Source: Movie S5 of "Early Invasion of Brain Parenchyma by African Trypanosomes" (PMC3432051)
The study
The authors infect adult female C57Bl/6 mice with fluorescent bloodstream-form trypanosomes, open a small cranial window over the parietal cortex, and film the small vessels of the cortex in living, anaesthetised mice by confocal microscopy at different times after infection.

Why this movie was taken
It belongs to the set filmed two days after infection with 10^6 Trypanosoma brucei brucei 90-13 (given intravenously). The parasites express mOrange (red). The blood plasma is marked with injected Alexa 647-conjugated albumin (shown in green); blood cells exclude this marker and look dark. Hoechst, a nuclear stain (blue), was used in these experiments, but blue is not obvious in the frames seen. The wide vessel is a postcapillary venule. Single panel; printed clock 0.00 to 6.52 s; the file has 6 frames, about 3 of them distinct. Scale bar 20 µm (from the matching figure).

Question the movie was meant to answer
At this stage of infection, where are the parasites, the blood cells and the plasma marker relative to the vessel, and does anything move or change over these seconds?

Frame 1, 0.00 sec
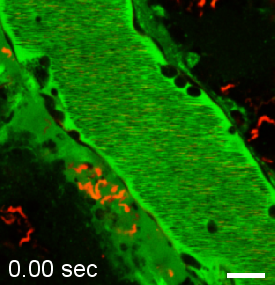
The question here is what has left the blood two days after trypanosomes entered it, at a postcapillary venule under the cortical window. Cortical endothelium, joined by tight junctions, normally keeps albumin and most cells in the lumen, and in inflammation venules are where leukocytes stick and cross. At about 60 µm wide, though, this vessel could lie at the brain surface, and dural vessels are leakier than most cortical ones (PMC4400075).

Blood is flowing quickly, since cells in the lumen smear into streaks along the scan lines; fainter mOrange streaks among them are probably trypanosomes carried in the stream. A brighter plasma layer with few blood cells lines the wall, and rounded dark cells up to about 9 µm across, probably leukocytes, sit in it against the endothelium, singly and in small groups. A faint, unbroken line in the mOrange channel follows both walls, so it is probably wall autofluorescence rather than parasites.

Labelled albumin also fills a cuff outside the thin dark wall, so plasma protein has probably leaked out, although window surgery could contribute. Small bright cells there may be macrophages that took up albumin. A cluster of trypanosomes lies in this cuff, with their bodies resolved, so they are not being swept along by blood. Others lie farther out in albumin-poor tissue, which argues against perfused capillaries; parenchyma or meninges would both fit. One frame cannot show when or where they crossed.

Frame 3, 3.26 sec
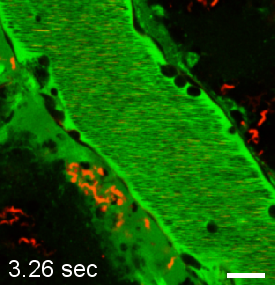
The trypanosomes outside the venule are alive and swimming. In about three seconds by the printed clock, most bodies in the perivascular cluster bend into new shapes or shift by several micrometres, while the vessel wall and albumin cuff stay put, so tissue drift is not the cause. The flagellum, attached along the body, probably drives this, but its beat is too fast to resolve here (about 18 per second in culture, PMC3499580), and individuals in the crowd cannot be matched between frames. The cluster as a whole stays in the cuff. A few small dark cells among the parasites also shift slightly, perhaps jostled by them.

Parasites outside the crowd change place more. Farther along the upper stretch of the cuff, one body now lies about 7 µm away, beside the outer face of the wall, if it is the same individual. In the lower cuff, none of the bodies overlaps an earlier outline. In albumin-poor tissue several bend close to their earlier sites, while small new mOrange profiles appear near the opposite wall, from swimming in plane or into the optical section.

The dark cells on the endothelium hold position to within about half a micrometre against rapid flow, which supports arrest rather than rolling. Two dark cells that appear to lie in midstream are equally fixed, so they probably adhere to the wall just above or below the focal plane. No cell or parasite visibly crosses the wall.

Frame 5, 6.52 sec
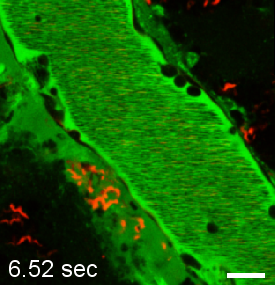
The trypanosomes keep swimming outside the venule, and across the vessel this brings parasites up to its outer wall. There a tangle lies about 4 µm closer to the vessel and now reaches the thin albumin strip beside it, while a neighbouring body has gone, by joining the tangle, swimming away or leaving the optical section. Which individuals moved cannot be told.

The cuff cluster is reshaped again yet occupies much the same patch. In culture, bloodstream forms average about 6 µm per second, and spaced obstacles the size of red cells make them faster, whereas denser meshes make them reverse (PMC3499580). Obstacles as such need not hold them, so a tight mesh, frequent turning or a tissue boundary could explain the local shuffling.

Outside the cluster, the parasites toward the lower end of the cuff are again in new places or shapes, and the one beside the wall on the upper stretch of the same side has left view. In the albumin-poor tissue beyond the cuff, several still bend close to their earlier sites.

The dark cells on the endothelium have now held for 6.5 seconds by the printed clock, consistent with firm adhesion, though a usual criterion is more than 30 seconds (PMC3610295). The albumin cuff is unchanged, so any leak predates the movie or is too slow to see. Nothing visibly crosses the wall.

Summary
Two days after infection, this venule carries fast blood while living trypanosomes occupy the tissue outside it. At 0.00 s, blood cells and faint mOrange streaks fill the lumen, rounded dark cells, probably leukocytes, sit against the endothelium, and labelled albumin fills both the lumen and a cuff outside the wall. Trypanosomes crowd in that cuff and lie farther out in albumin-poor tissue.

By 3.26 s, most parasites in the cuff have bent or shifted by micrometres, and those outside the crowd have moved more, while the wall, albumin and adherent dark cells hold position. Parasite motility, probably flagellar, therefore explains the change better than flow or tissue drift. By 6.52 s, the cluster is reshaped again but stays in the cuff, and across the vessel a tangle lies about 4 µm closer and reaches the albumin strip beside the outer wall. The dark cells still resist the stream, consistent with firm adhesion. No cell or parasite visibly crosses the wall, so the route that let parasites out is not seen.

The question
The movie answers this partly. Position is fairly clear in all three frames: most blood cells flow in the lumen while some adhere to the wall; albumin lies in the lumen and cuff; resolved trypanosomes lie in the cuff and in albumin-poor tissue. Whether that tissue is parenchyma or meninges stays open, because no marker outlines the endothelial basement membrane, pia, glia limitans or unperfused vessels. Thinned-skull imaging placed extravascular trypanosomes essentially in the dura (PMC4400075), and electron microscopy of rat brain late in infection placed them in the pia (PMC3320268). Change is clear from 0.00 to 3.26 and 6.52 s: parasites outside the vessel move, while the adherent dark cells and albumin cuff do not. Each image is repeated for two clock steps of 1.63 s, so the true gaps could be shorter than printed. The movie cannot show how or when parasites crossed, or what caused the leak. The companion movie filmed five hours after infection with another subspecies shows no albumin cuff, so an open window does not always cause one.

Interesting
1. The dark cells stay on the endothelium in all frames, yet no trypanosome is clearly held on its luminal face. The only fixed mOrange-channel signal there is a faint line along both walls, probably autofluorescence. Parasite crossing may be brief, rare, or happen elsewhere. Confidence is low, because this is one optical section over a few seconds. Longer volume imaging with labelled endothelium and leukocytes would test it.

2. The largest dark-cell group borders a wedge of plasma with few blood cells. A lone adherent leukocyte in a companion movie from the same day borders a similar wedge, so adherent cells probably shelter a slow-flow pocket, which might favour further adhesion; a side branch delivering plasma is the alternative. Confidence is moderate for the pattern, low to moderate for shelter. Tracer-particle velocimetry and a full stack would separate them.

3. The cuff cluster keeps moving inside without dispersing, while parasites outside it shift more freely. Because obstacles spaced like red cells speed trypanosomes up in culture (PMC3499580), looser crowding alone is a weak explanation; tight matrix, the outer tissue boundary, frequent turning or attraction to leaked plasma could retain it. Confidence is moderate for short-term retention, low for mechanism. Sparse two-colour parasites, faster volume imaging and labelled laminin and astrocyte endfeet would show which parasites stay and what they meet.

